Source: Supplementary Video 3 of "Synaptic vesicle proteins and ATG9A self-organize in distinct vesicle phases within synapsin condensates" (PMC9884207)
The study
The authors study how synaptic vesicles and other vesicles are organised with the protein synapsin, in COS7 cells and in cultured mouse hippocampal neurons, and whether these vesicle clusters behave like liquids.

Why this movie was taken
It is a live test of vesicle release with and without 1,6-hexanediol, an alcohol used to probe liquid-like assemblies. The neurons express vGlut-pHluorin (green), a vesicle membrane protein with a pH-sensitive tag that is dim in an acidic vesicle and brightens when the vesicle fuses with the plasma membrane, and mCherry-synapsin (red), a synaptic vesicle-associated protein. Release is stimulated with high potassium (60 mM KCl); 1,6-hexanediol is used at 3%. Treatments are indicated by labels in the frames, including a washout. Single panel, both colours merged, spinning disk confocal. The printed clock (min:sec) runs from 00:00 to 06:05; the methods give 5 s between images. Scale bar 20 µm.

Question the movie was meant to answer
How do the green and red signals along the axons behave under stimulation in the presence or absence of 1,6-hexanediol?

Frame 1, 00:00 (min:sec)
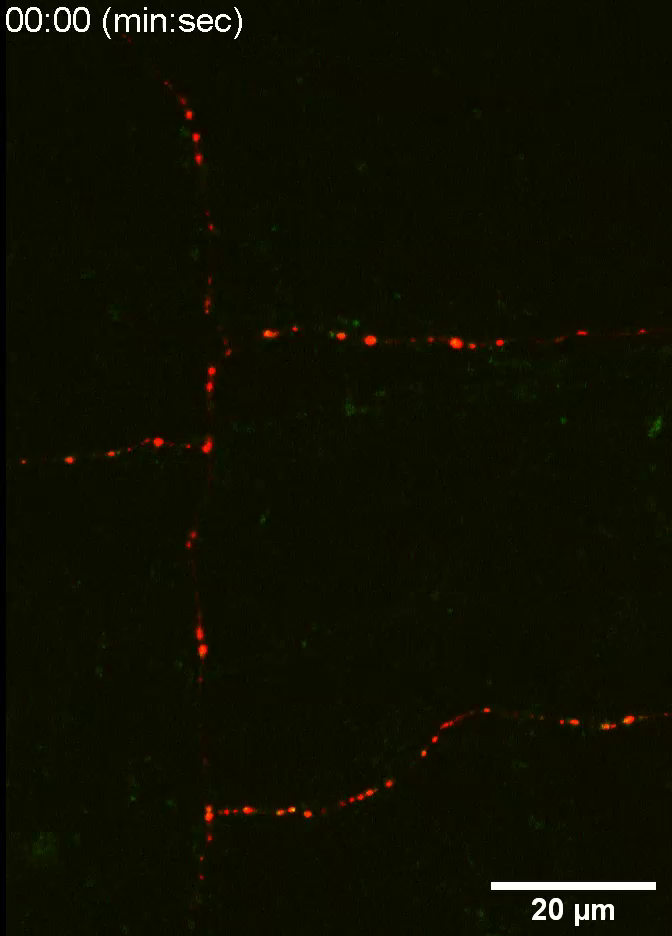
The axon of a cultured hippocampal neuron is at rest, its synaptic vesicles gathered in presynaptic boutons strung along its branches. mCherry-synapsin marks these boutons as compact puncta, about 1 µm across and spaced a few micrometres apart, while the thin shaft between them carries only a trace. Synapsin binds vesicle membranes and, through its disordered region and binding partners, is thought to hold vesicles in a condensate-like cluster while leaving them mobile enough to reach release sites.

The vGlut-pHluorin tag faces the vesicle lumen, which the proton pump keeps acidic, so the tag is quenched. It is barely detectable in most boutons, as expected if most vesicles are intact and few tagged molecules sit on the surface. Some boutons on the lower branch already show a modest vGlut-pHluorin signal, probably from a surface-resident pool or higher expression; faint patches off the axon are probably background.

High potassium should depolarise the axon, open calcium channels and drive fusion, exposing the tag to neutral medium; endocytosis and reacidification would then quench it. Hexanediol tests whether weak interactions holding synapsin and vesicles together matter for this cycle. No treatment label is present yet, so this is the baseline.

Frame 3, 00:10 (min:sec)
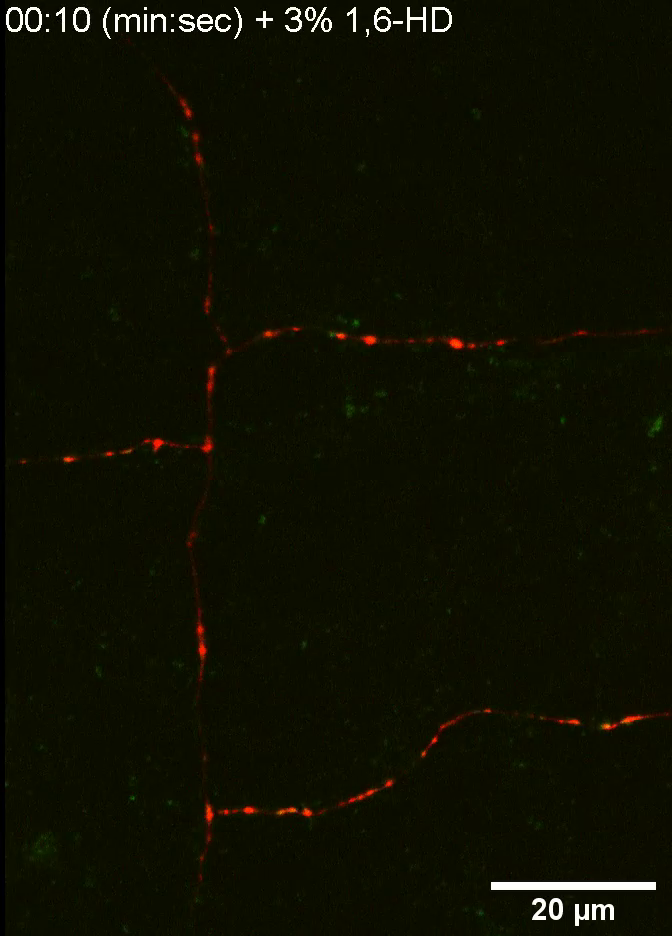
Synapsin begins escaping from the boutons into the axon shaft as hexanediol arrives. The boutons are unchanged at 00:05, but by 00:10 mCherry-synapsin fills many of the formerly dark stretches between them. Small boutons on the vertical axon dim and stretch along its axis, while the largest on the upper side branch stay bright, perhaps because they hold more synapsin or disperse more slowly.

Loss within about 5 s of compact puncta, with signal gained alongside them, fits hexanediol weakening the interactions that retain synapsin, which then spreads along the narrow shaft. Synapsin may be leaving the vesicles, or vesicles may be dispersing with it; quenched vGlut-pHluorin cannot settle which. Activity can also disperse synapsin, through calcium-dependent phosphorylation, but vGlut-pHluorin shows no general rise, so massive fusion is not evident. Hexanediol's effects on membranes or osmolarity remain possible contributors.

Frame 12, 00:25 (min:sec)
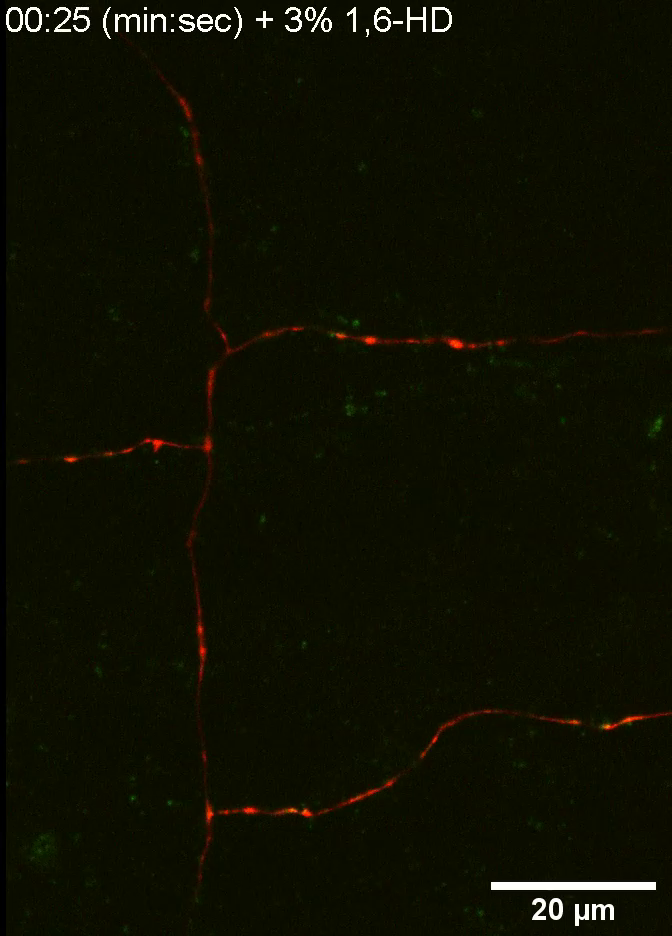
Synapsin keeps draining from the boutons and evening out along the axon, now gradually rather than in the abrupt step seen as hexanediol arrived. Over these 15 s the small mCherry-synapsin puncta on the upper vertical axon and lower branch lose contrast and merge with the shaft, whose remaining dark gaps fill in until the branches look nearly continuous. A freely diffusing protein should cross a few micrometres of axon in seconds, so the slower phase probably reflects synapsin still being released from clusters, or moving while attached to vesicles.

The largest boutons on the upper branch shrink and dim slightly but persist. They may hold more vesicle-bound synapsin, though a wide varicosity also looks brighter than a thin shaft when filled with evenly dispersed protein.

vGlut-pHluorin shows no clear rise, so the dispersal proceeds without detectable net exocytosis, which weakens activity-driven release as its cause. The axon's branches stay continuous and unswollen, arguing against gross membrane damage.

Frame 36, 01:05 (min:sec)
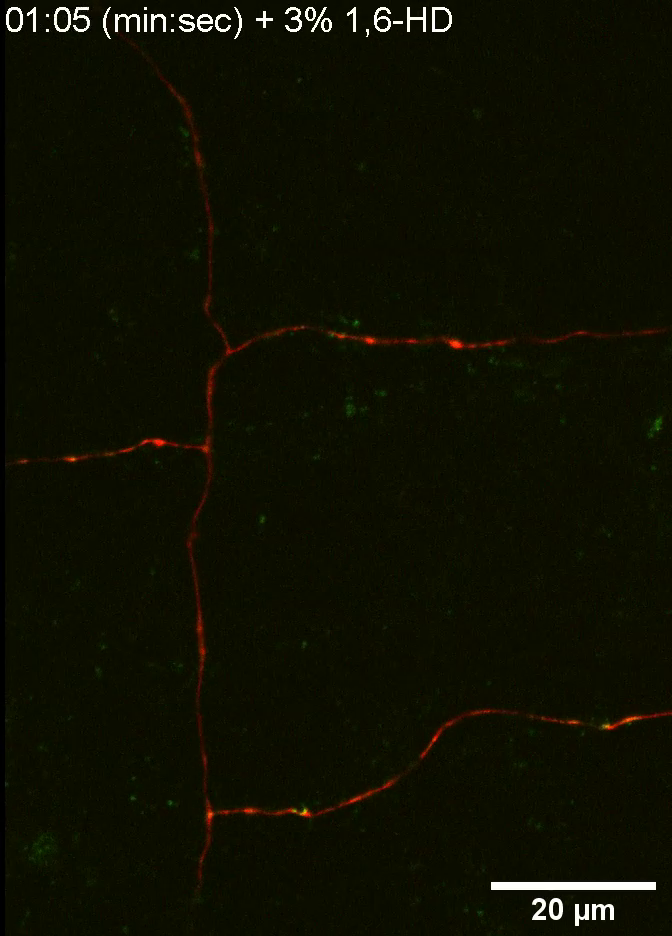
The synapsin redistribution is slowing toward a new, more even steady state while hexanediol remains present. Over these 40 s the remaining small mCherry-synapsin puncta, such as the pair on the mid-vertical axon and those at the branch points, fade gradually into the shaft, and the bouton-poor stretch of vertical axon above the lower branch keeps filling. The two large boutons on the upper branch lose a little more signal but still stand out. They probably combine a wider varicosity with synapsin that remains bound to vesicles or other partners, which hexanediol need not remove. The synapsin summed along the axon stays level, so this is redistribution, with little loss or bleaching.

vGlut-pHluorin shows no axon-wide rise. One bouton near the bend of the lower branch is an exception: its tag climbs steadily by about half from 00:40 to 01:05, while the rest of that branch stays flat. Local spontaneous fusion, or tagged membrane gathering there, could explain it. Hexanediol alone therefore neither triggers widespread net fusion nor broadly neutralises vesicles, since loss of their acidity would also brighten the tag. In fixed hippocampal neurons, 1 min in 3% hexanediol dispersed the vesicle protein VGLUT1 less than synapsin (PMC10209458), so vesicles have probably loosened here too, though quenched tag cannot show it.

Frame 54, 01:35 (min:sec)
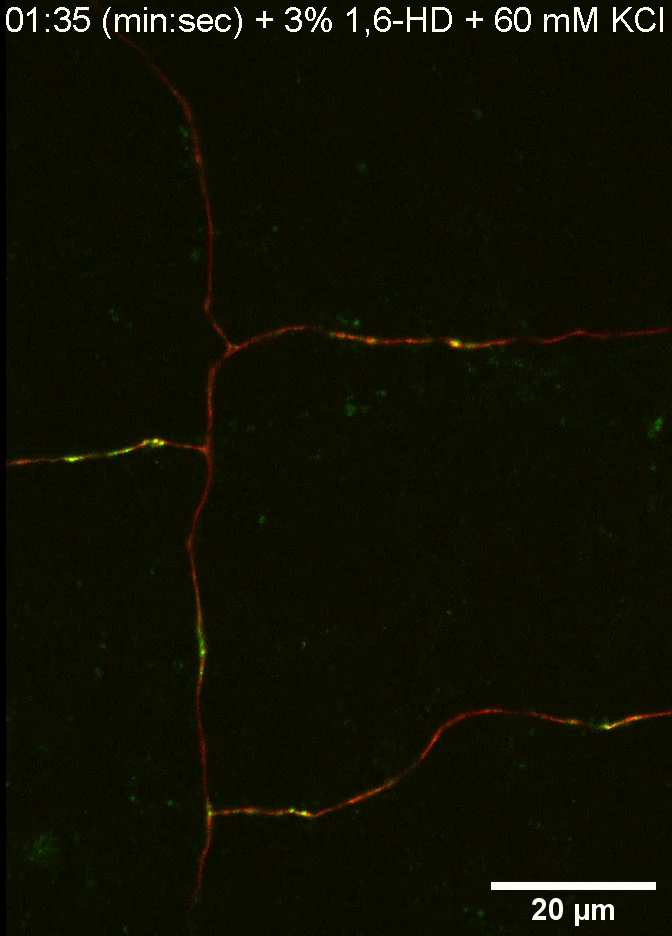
Vesicles are fusing at many presynaptic boutons in response to KCl, even though hexanediol has already dispersed much of the synapsin. vGlut-pHluorin jumps at 01:10, the first frame labelled with KCl, along the left branch, the large upper-branch boutons and the lower branch; the mid-vertical axon brightens further by 01:15. The axon's total tag, more than doubled, then stays level to 01:35, though the left branch keeps climbing. Depolarisation-driven calcium entry probably triggers this fusion, so the release machinery still works without tightly clustered synapsin; the active-zone protein bassoon resists the same hexanediol dose in other neurons (PMC10209458).

The response is concentrated at former boutons, while much of the upper vertical axon barely changes. Some fusion-competent vesicles therefore remain at or near release sites, although this does not show whether the reserve cluster has dispersed. Signal extending a few micrometres beside boutons could be vGlut diffusing in the plasma membrane or fusion of scattered vesicles.

The plateau suggests that retrieval and reacidification balance or lag behind fusion; the movie cannot tell whether hexanediol slows them. KCl also pushes synapsin dispersal further: within 5–10 s the surviving mCherry-synapsin pair on the mid-vertical axon blends into the shaft and bouton contrast drops along the whole axon, after hexanediol's effect had nearly levelled. Calcium-dependent phosphorylation probably adds to hexanediol here.

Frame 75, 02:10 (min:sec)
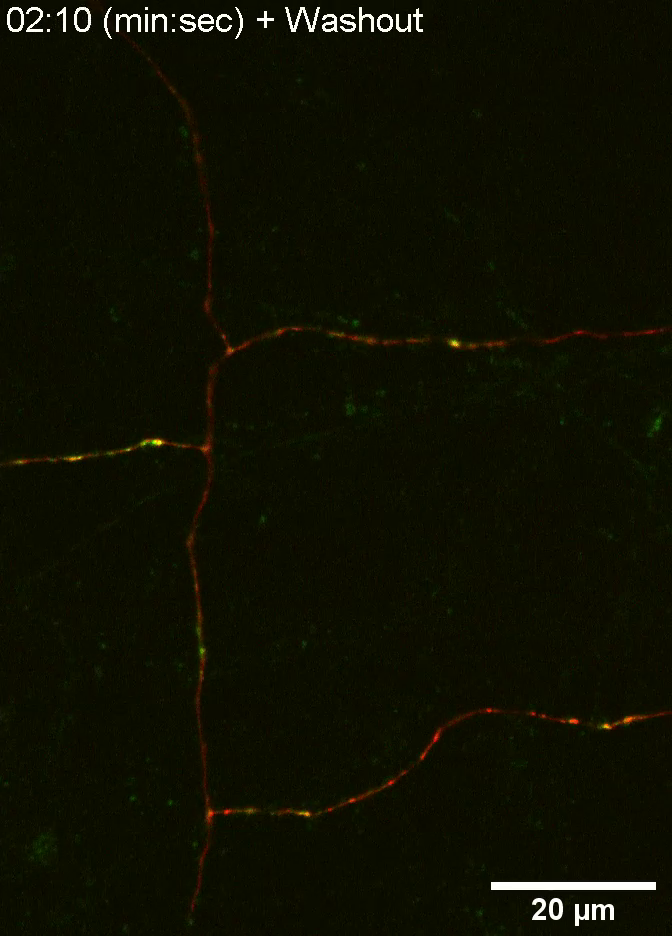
Synapsin begins to recluster as hexanediol and KCl are washed out, after a phase in which its distribution changed little. From 01:35 to 02:05 fused vGlut-pHluorin stays bright at the left-branch boutons, while on the mid-vertical, upper and lower axon the evoked signal fades by roughly a quarter to a third, as if retrieval were already gaining there. At 02:10, the first washout frame, mCherry-synapsin on the lower branch breaks into small puncta with darker gaps between them. Return within about 5 s suggests that synapsin already in the axon is reassembling, probably on vesicles or vesicle remnants, without needing new synthesis. Recovery is partial: the upper vertical axon remains mostly diffuse.

vGlut-pHluorin drops over the same step on the left branch, mid-vertical axon and parts of the lower branch. With depolarisation ending, fusion should slow while endocytosis and reacidification quench the tag. However, mCherry-synapsin also dims by about a fifth on the vertical axon and upper branch in this one step, and faint background processes come into view, so a small focus shift contributes to the dimming there. On the lower branch synapsin loses little brightness while beading, so its reclustering is real. Because both drugs leave together, ending KCl-driven synapsin phosphorylation could also aid reclustering.

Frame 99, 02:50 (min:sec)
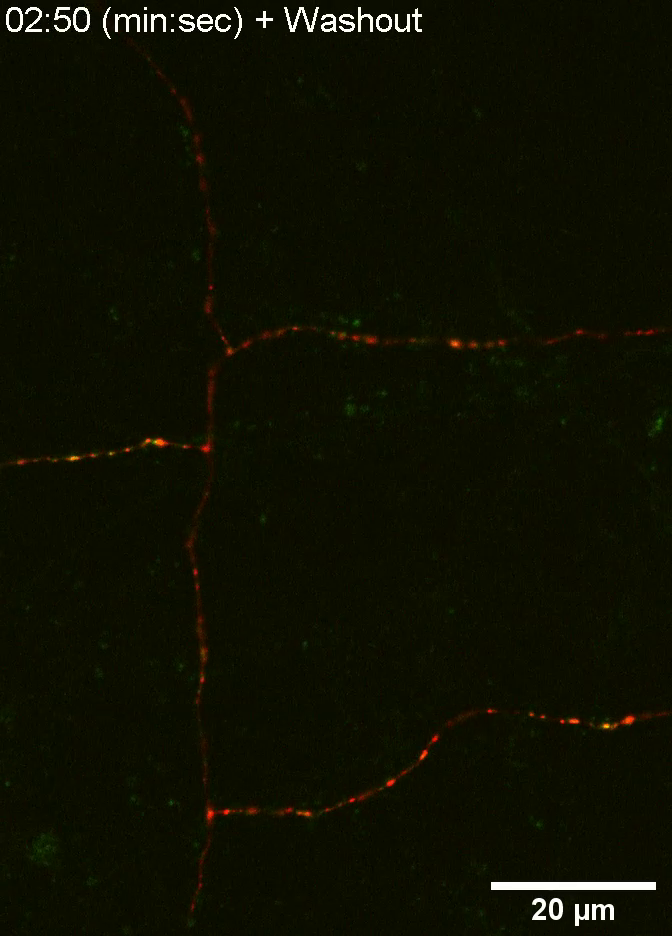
Synapsin is reassembling along the whole axon now, and the fused vesicle protein is being retrieved. On the lower branch, mCherry-synapsin puncta already present at 02:10 brighten in place while the shaft between them darkens, and the elongated streak at the bend resolves into separate spots by 02:50. Clusters therefore probably grow by recapturing nearby axonal synapsin. The vertical axon and upper branch lag, becoming beaded mainly after 02:30, perhaps because they hold less synapsin or fewer vesicles to seed clusters, although they also sit slightly out of focus since washout.

vGlut-pHluorin declines gradually over these 40 s in the left branch, upper-branch boutons and mid-vertical axon, leaving signal in a few boutons. Roughly half of the tag signal left at 02:10 above the pre-KCl level is gone within about 20–30 s, which fits endocytosis followed by reacidification, so this machinery appears to work after hexanediol. Total synapsin and off-axon patches stay nearly constant over the same period, so this gradual fade is quenching and not a further change in focus. Synapsin returns before the tag is fully quenched, so reclustering does not wait for complete retrieval, although the two may be coupled.

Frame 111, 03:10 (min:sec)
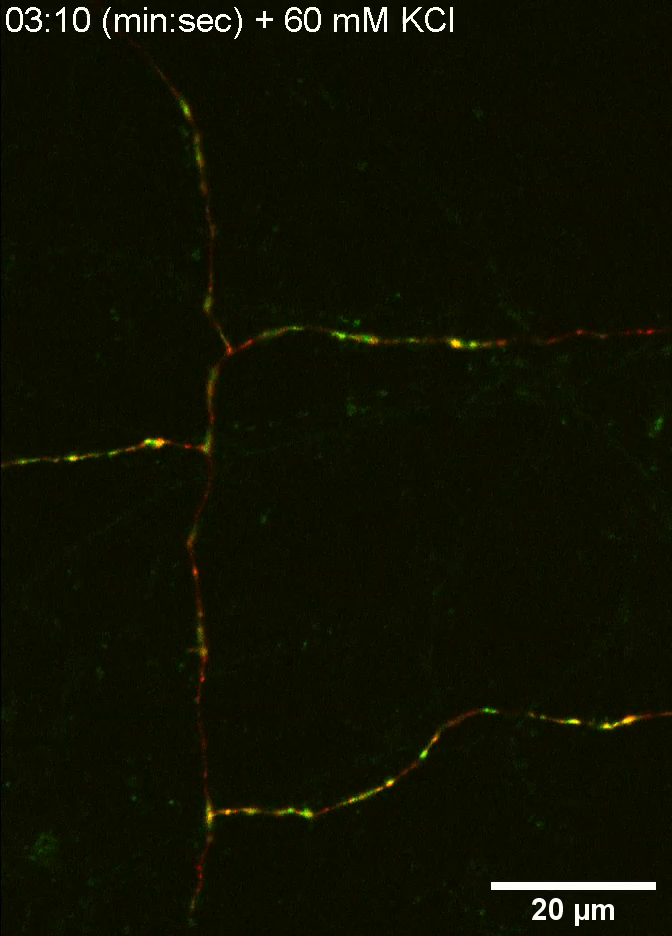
The axon answers a second depolarisation, now after hexanediol washout, with another synchronous burst of vesicle fusion. Through 03:05 vGlut-pHluorin keeps fading while synapsin puncta persist with little further change. At 03:10, the first frame labelled KCl, the tag brightens within one 5 s interval on the left, upper and lower branches, by about three times as much as in the first frame of KCl with hexanediol. Vesicles acidified during the washout have probably fused again, so the axon still supports repeated release.

The upper vertical axon, which barely responded under hexanediol, now lights up in elongated stretches. Hexanediol may have dampened release there, through vesicle dispersal or effects on excitability or calcium entry, but one sequential comparison cannot separate these from stimulus history. The axon also comes back toward focus, since synapsin brightens by about a tenth, but the tag rises more than threefold and off-axon patches do not brighten.

mCherry-synapsin loses some punctate contrast, notably just above the left branch and on the lower branch, while several puncta persist. This may be the start of activity-driven dispersal. A short synapsin-containing spur appears beside a mid-vertical bouton in this same frame; its arrival with the new solution makes mechanical movement or focus as likely as membrane outgrowth.

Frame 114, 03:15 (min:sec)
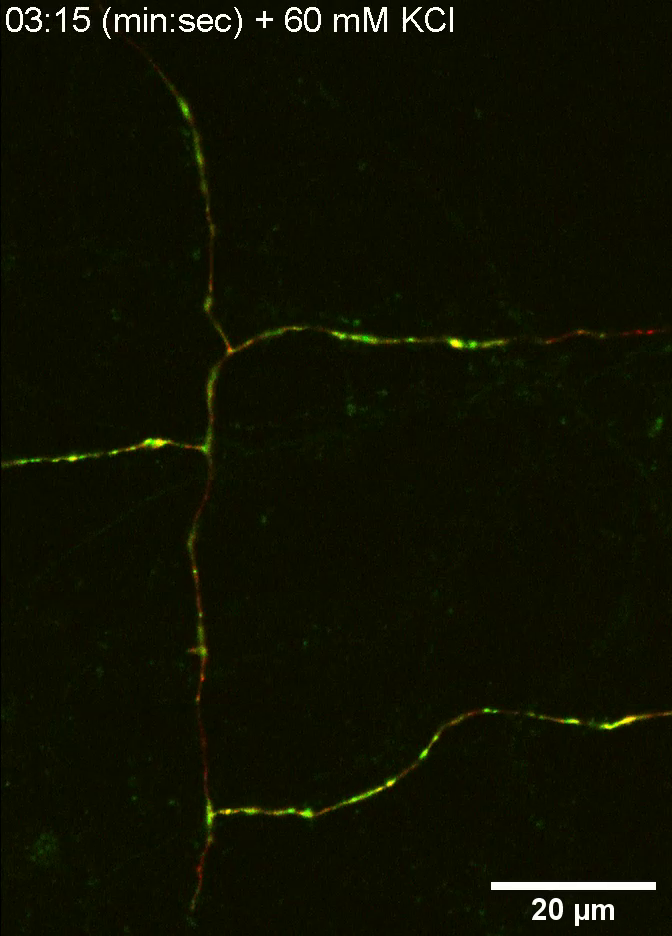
Vesicles continue to fuse faster than their membrane protein is retrieved. Over these 5 s vGlut-pHluorin brightens further at boutons on the left, upper and lower branches, and also strengthens in stretches between them, while off-axon patches do not brighten, so a focus change is an unlikely cause. The axon's evoked tag signal is now about four times the peak reached with KCl in hexanediol. The gain is uneven: less than twofold on the left branch and mid-vertical axon, about fivefold on the upper and lower branches, and tenfold or more on the upper vertical axon. Hexanediol had therefore probably limited release, most at sites that barely responded, though stimulus order could contribute. The filled-in stretches probably reflect vGlut spreading through the axonal plasma membrane, though release from scattered vesicles would look similar. The lower vertical axon and far end of the upper branch still show little tag.

Synapsin now seems to be loosening from its clusters without hexanediol present. Its puncta lose contrast along most of the axon, including the outer upper branch, where little tag signal interferes; some spots persist. In cultured hippocampal neurons, high potassium disperses synapsin in a calcium-dependent way while VGLUT1 largely stays in boutons (PMC10209458); phosphorylation that detaches synapsin from vesicles probably contributes here.

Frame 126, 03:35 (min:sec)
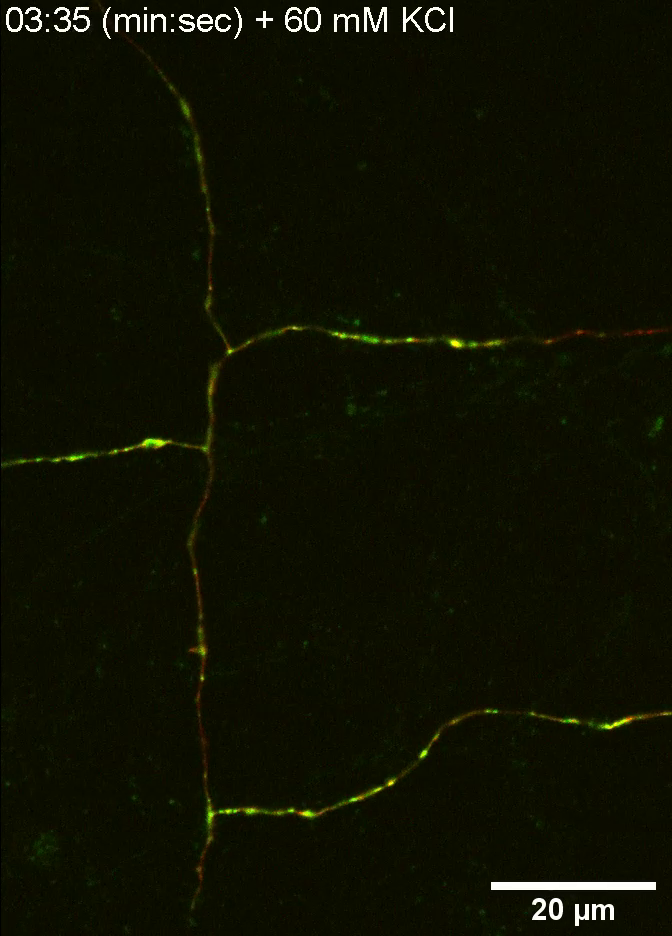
Fusion has passed its peak, and the axon is now redistributing vesicle protein and starting to take it back while still in KCl. vGlut-pHluorin tops out at about 03:15–03:20 and loses a little under a tenth of its evoked signal by 03:35. On the upper vertical axon, the elongated stretches dim gradually and lose their sharp edges, while the large boutons on the left and upper branches stay bright. Lateral spread of vGlut in the plasma membrane would flatten the signal, and endocytosis with reacidification would lower it. At the upper branch point the tag, already bright at 03:15, still climbs until about 03:25 while the stretches around it begin to dim, which favours spread, although local release could look the same.

Synapsin keeps dispersing without hexanediol for about the first 10 s, then holds. The mCherry-synapsin spot at that branch point fades by about a quarter within 10 s, and the outer upper branch becomes a more even line, supporting the activity-driven loosening suggested earlier. Total synapsin along the axon hardly changes, so this is spread and not bleaching. Some puncta remain on the lower branch, so dispersal is incomplete, perhaps because part of the synapsin stays bound to unfused vesicles.

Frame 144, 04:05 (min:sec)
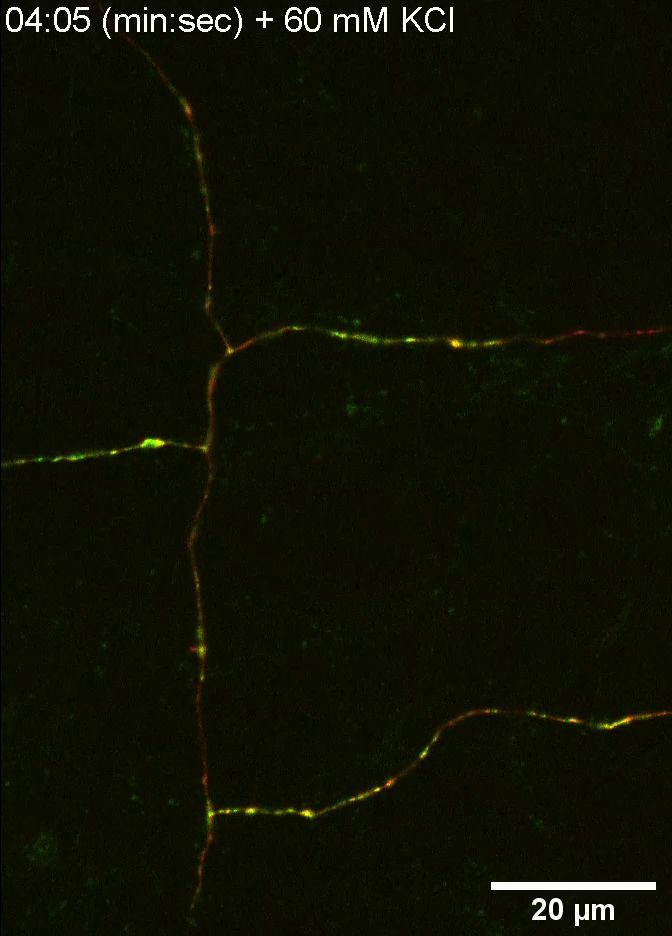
The axon is now retrieving vGlut faster than it adds it by fusion, even though KCl is still present. About a quarter of the evoked vGlut-pHluorin signal fades over these 30 s, along the upper vertical axon, the upper branch and the lower branch, while the large left-branch bouton stays bright. Off-axon patches and total axonal synapsin change little, so defocus and bleaching are unlikely. Calcium channel inactivation and depletion of releasable vesicles have probably slowed fusion, letting endocytosis and reacidification dominate; lateral spread may add to the loss.

Synapsin dispersal has stopped and begins to reverse at some sites. mCherry-synapsin itself brightens by about a third at the top bouton of the vertical axon and by about a fifth at the upper branch point, and bouton contrast rises along most of the axon, so this is reclustering and not just fading tag. Falling calcium and synapsin dephosphorylation, together with newly retrieved vesicles to bind, could explain it before washout.

One new cluster is also travelling. From about 03:40 a synapsin punctum condenses on the lower vertical axon and moves about 4 µm toward the lower branch point by 04:05, at roughly 0.16 µm/s. Steady one-way travel at this speed suggests motor transport of a small vesicle packet, though the vesicles themselves are barely visible there.

